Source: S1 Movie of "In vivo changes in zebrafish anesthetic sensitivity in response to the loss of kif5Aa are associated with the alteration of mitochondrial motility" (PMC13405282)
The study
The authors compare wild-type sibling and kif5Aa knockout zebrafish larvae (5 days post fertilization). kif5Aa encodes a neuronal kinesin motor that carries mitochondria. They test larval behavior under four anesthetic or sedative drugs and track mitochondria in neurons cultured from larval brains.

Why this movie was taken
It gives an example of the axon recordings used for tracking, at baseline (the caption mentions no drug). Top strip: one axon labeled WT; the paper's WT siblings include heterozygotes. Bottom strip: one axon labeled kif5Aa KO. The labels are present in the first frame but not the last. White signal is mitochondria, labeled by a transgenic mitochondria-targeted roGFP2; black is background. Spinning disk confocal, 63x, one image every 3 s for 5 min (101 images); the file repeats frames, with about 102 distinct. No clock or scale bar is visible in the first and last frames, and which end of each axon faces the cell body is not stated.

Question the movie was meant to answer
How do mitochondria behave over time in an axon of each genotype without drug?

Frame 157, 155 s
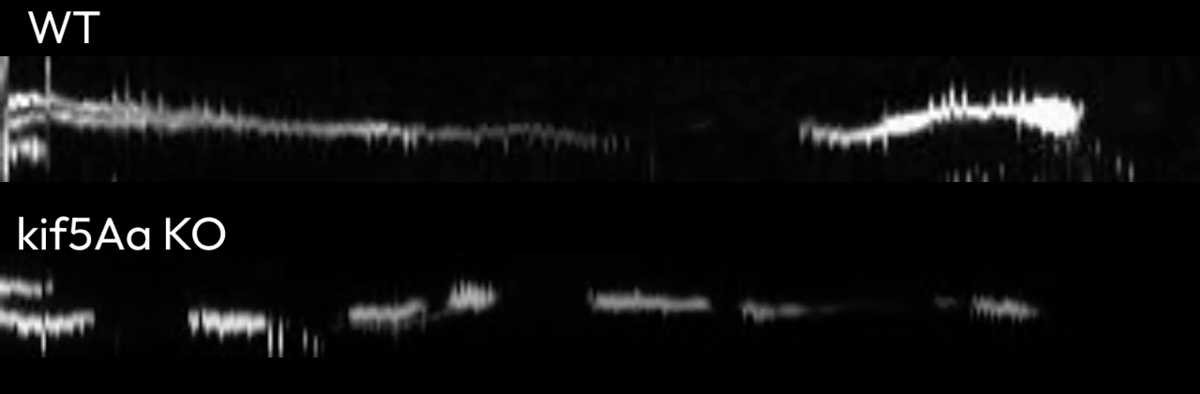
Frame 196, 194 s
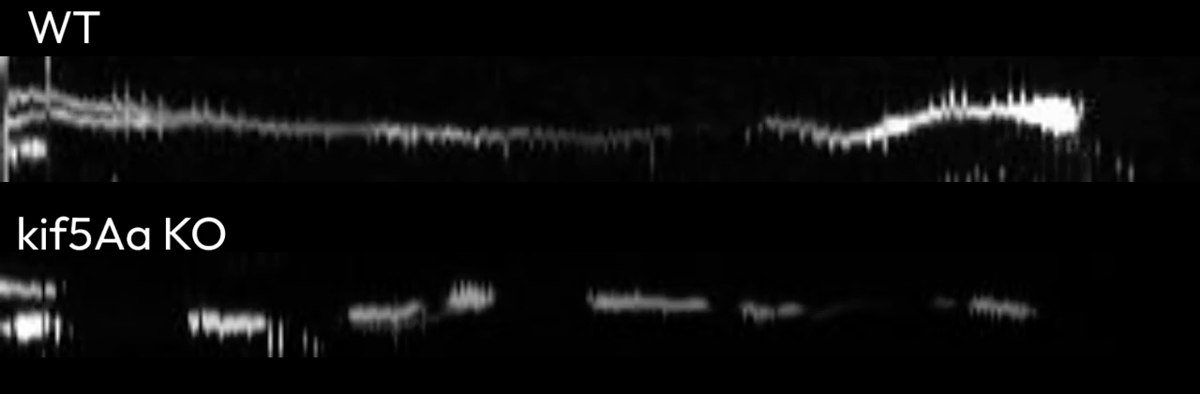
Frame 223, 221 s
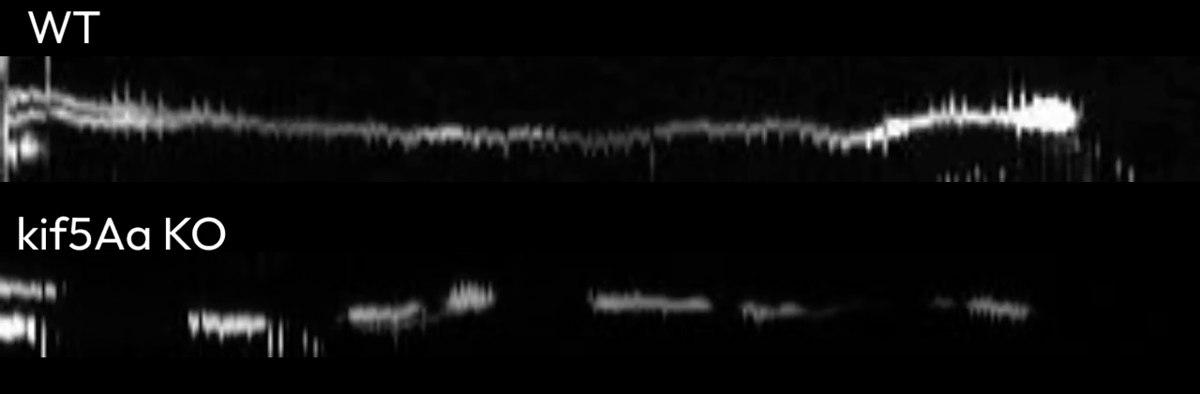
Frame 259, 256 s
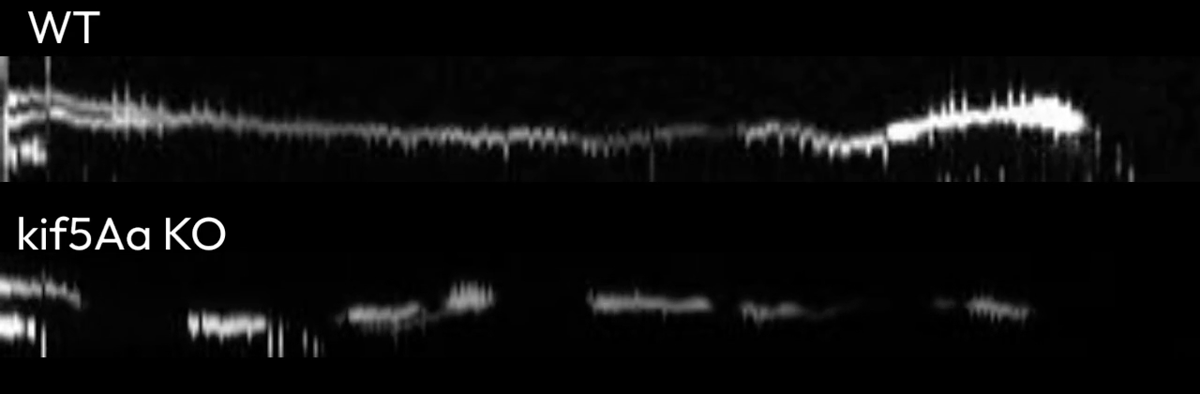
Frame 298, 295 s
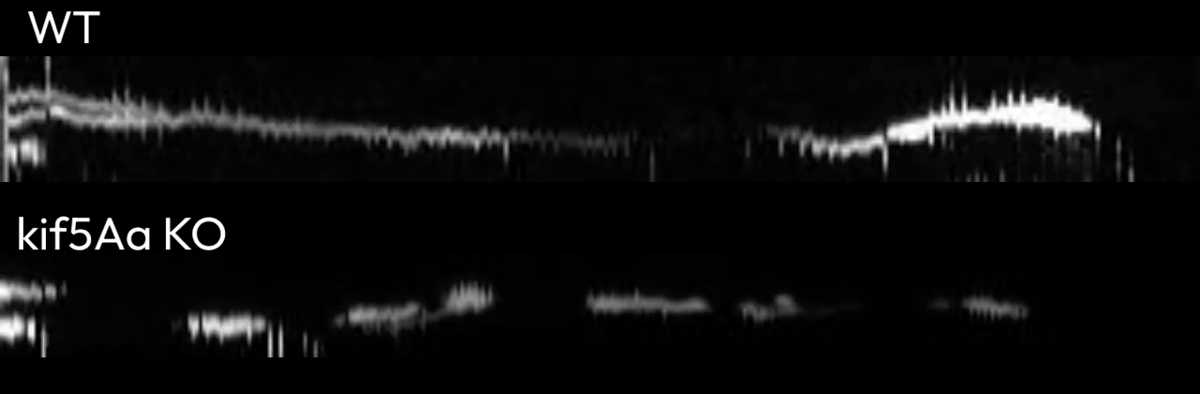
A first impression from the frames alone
Two mitochondrial tips advance from opposite sides, meet, then part asymmetrically. Frames: from about 155 s the strand tip and the accumulation's extension both grow into the same gap. They form continuous signal by about 212 s, thin from 238 s, and separate at 285-295 s. The strand tip withdraws quickly, but at 300 s it still lies beyond the dim mitochondrion's starting end. The accumulation's extension keeps most of its gain. A large brightness step persists across the contact, with no obvious filling of the dim strand. Inference: the lack of visible equalisation favours touching or overlap over lasting matrix mixing, although a thin tubule can look dim from its small volume. Recoil on one side only suggests that this side was under tension or changed motor direction.

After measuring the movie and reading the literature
Two mitochondria touch, break, rejoin, then separate
In one nerve fibre labelled wild type, a dim mitochondrial strand and an arm of a bright mitochondrial cluster grew toward each other, joined visibly for about 75 seconds with one clear break and rejoining, and then separated; whether they fused, and what pulled them apart, is untested.

What cannot be tested here comes first: no marker reports matrix exchange, motors or microtubules, and there is one focal plane. Fusion and the cause of parting are therefore open. Everything below concerns 1 encounter in 1 WT axon.

The encounter is real. A dim strand tip advances from x 567 to 680 and an arm of a bright accumulation from 800 to about 705-735, across an initially empty gap apart from a faint small object. None of 70 images before 210 s shows a bridge in any of 16 settings; from 210 s signal is continuous. Parting starts at 285 s.

Three details change the reader's account. First, the contact breaks once, at 252 s, and is joined again in the next image. This break appears in all 16 settings; other thin moments depend on threshold, so repeated flicker is not shown. Focus measures are steady. Second, the brightness step disappears in two images, 222 and 234 s, and returns each time. Signal rises ahead and dips behind in those images, as if bright material slid forward and back; brief matrix flow would also fit. No lasting filling is seen. Third, the arm retracts before the parting, at about 261-279 s, and the strand tip follows it. By 300 s only faint arm signal is back, and its bright edge remains at 779.

The proposed snap-back under tension is not supported, but not excluded. The same tip withdrew twice before touching anything, 26 px at 15-21 s and about 55 px at 126-138 s. Against me, the final withdrawal is larger and faster, 95 px in 12 s. A bright front well behind the tip moves back a similar distance and has shifted by 285 s, which suggests that the strand moves as a body; shift correlation was too inconsistent to confirm it. I dropped a second-strand control that may not be contact-free. Tip positions jump among fixed columns, consistent with straightening artefacts.

The most likely reading, about 60%, is ordinary extension and reversal of long mitochondria that touch or overlap without lasting mixing. Brief fusion is next, about 20%.

The paper plots only motility (Figs 5-8), and its S4 kymographs show a different WT axon. Combined fusion and fission in fly axons, contacts that mostly do not fuse in neurons and kissing mitochondrial extensions are published. What is left is an example in a zebrafish axon, of low novelty; photoactivated matrix GFP would decide between touch and fusion.

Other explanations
1. Brief true fusion, then fission (kiss-and-run): about 20%. For: bridge present in most of 25 images from 210 to 282 s (24 of 25 at the 8-level threshold with 7-px smoothing); step lost in 2 images, which could be matrix flow; a thin tube can look dim. Against: no lasting change in the dim strand; break and rejoin around 252 s. Untested.
2. Elastic recoil of a tensed link (reader's suggestion): about 8%. For: final withdrawal is one-sided and about twice as large as this tip's largest contact-free withdrawal. Against: contact-free withdrawals exist (2 episodes); the interior front moves as the bridge thins; pause at 288-291 s; rejoining after 252 s. Not excluded.
3. Side-by-side passage without touching: about 8%. For: parallel strands are resolved at the left end. Touch and close passage cannot be separated here.
4. Focus, drift or straightening artefact making the whole bridge: about 4%. For: fixed-column jumps. Against: stable sharpness and background at 246-258 and 279-300 s.

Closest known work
Nearest opened: PMC4705540 (passages). Fusion and combined fusion-fission, likened to kiss-and-run, in Drosophila larval axons; 35 events, 27 of them between stationary and moving mitochondria. Same: transient joining in axons. Differs: photobleaching used to show exchange; none here. Left as new: only the example itself, long tips in a cultured zebrafish axon with one break and rejoining.
PMC4798454 (opened whole, a meeting abstract): 1 in 14 contacts fuses in cultured cortical neurons. Differs: no tip behaviour described.
PMC10215794 (passages): review of mitochondrial extensions that extend, retract, form kissing junctions or fuse, with transfer of photoactivated GFP through a transient tubule in seconds. Differs: mainly non-neuronal.
PMC10998583 (passages): tension-driven tails that break or retract, in cell lines.
PMC3981180 (passages): contiguous mitochondria couple without matrix mixing.
PMC3359327: listing only, not opened. PMC2771091 (Liu 2009) is not in the open collection.

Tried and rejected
Repeated touching: narrowed to one clear break (252 s) after testing 16 settings. Recoil: not needed, but not excluded, because the final withdrawal exceeds the contact-free ones. Second-strand control (tip 418 to 371 at 99-105 s, back to 415 at 108 s): same at 3 thresholds, but that tip faces another segment across a gap of only about 22 px on artefact-prone columns, so it may not be contact-free; given no weight. Rigid-shift correlation: inconsistent. Elastic versus motor curve fit: not attempted, five points on quantised positions. Absolute speed: not claimed, as the WT strip has no scale bar; if it shares the KO zoom inferred from S4 Fig (about 17 px/um), the withdrawal is about 0.5 um/s.

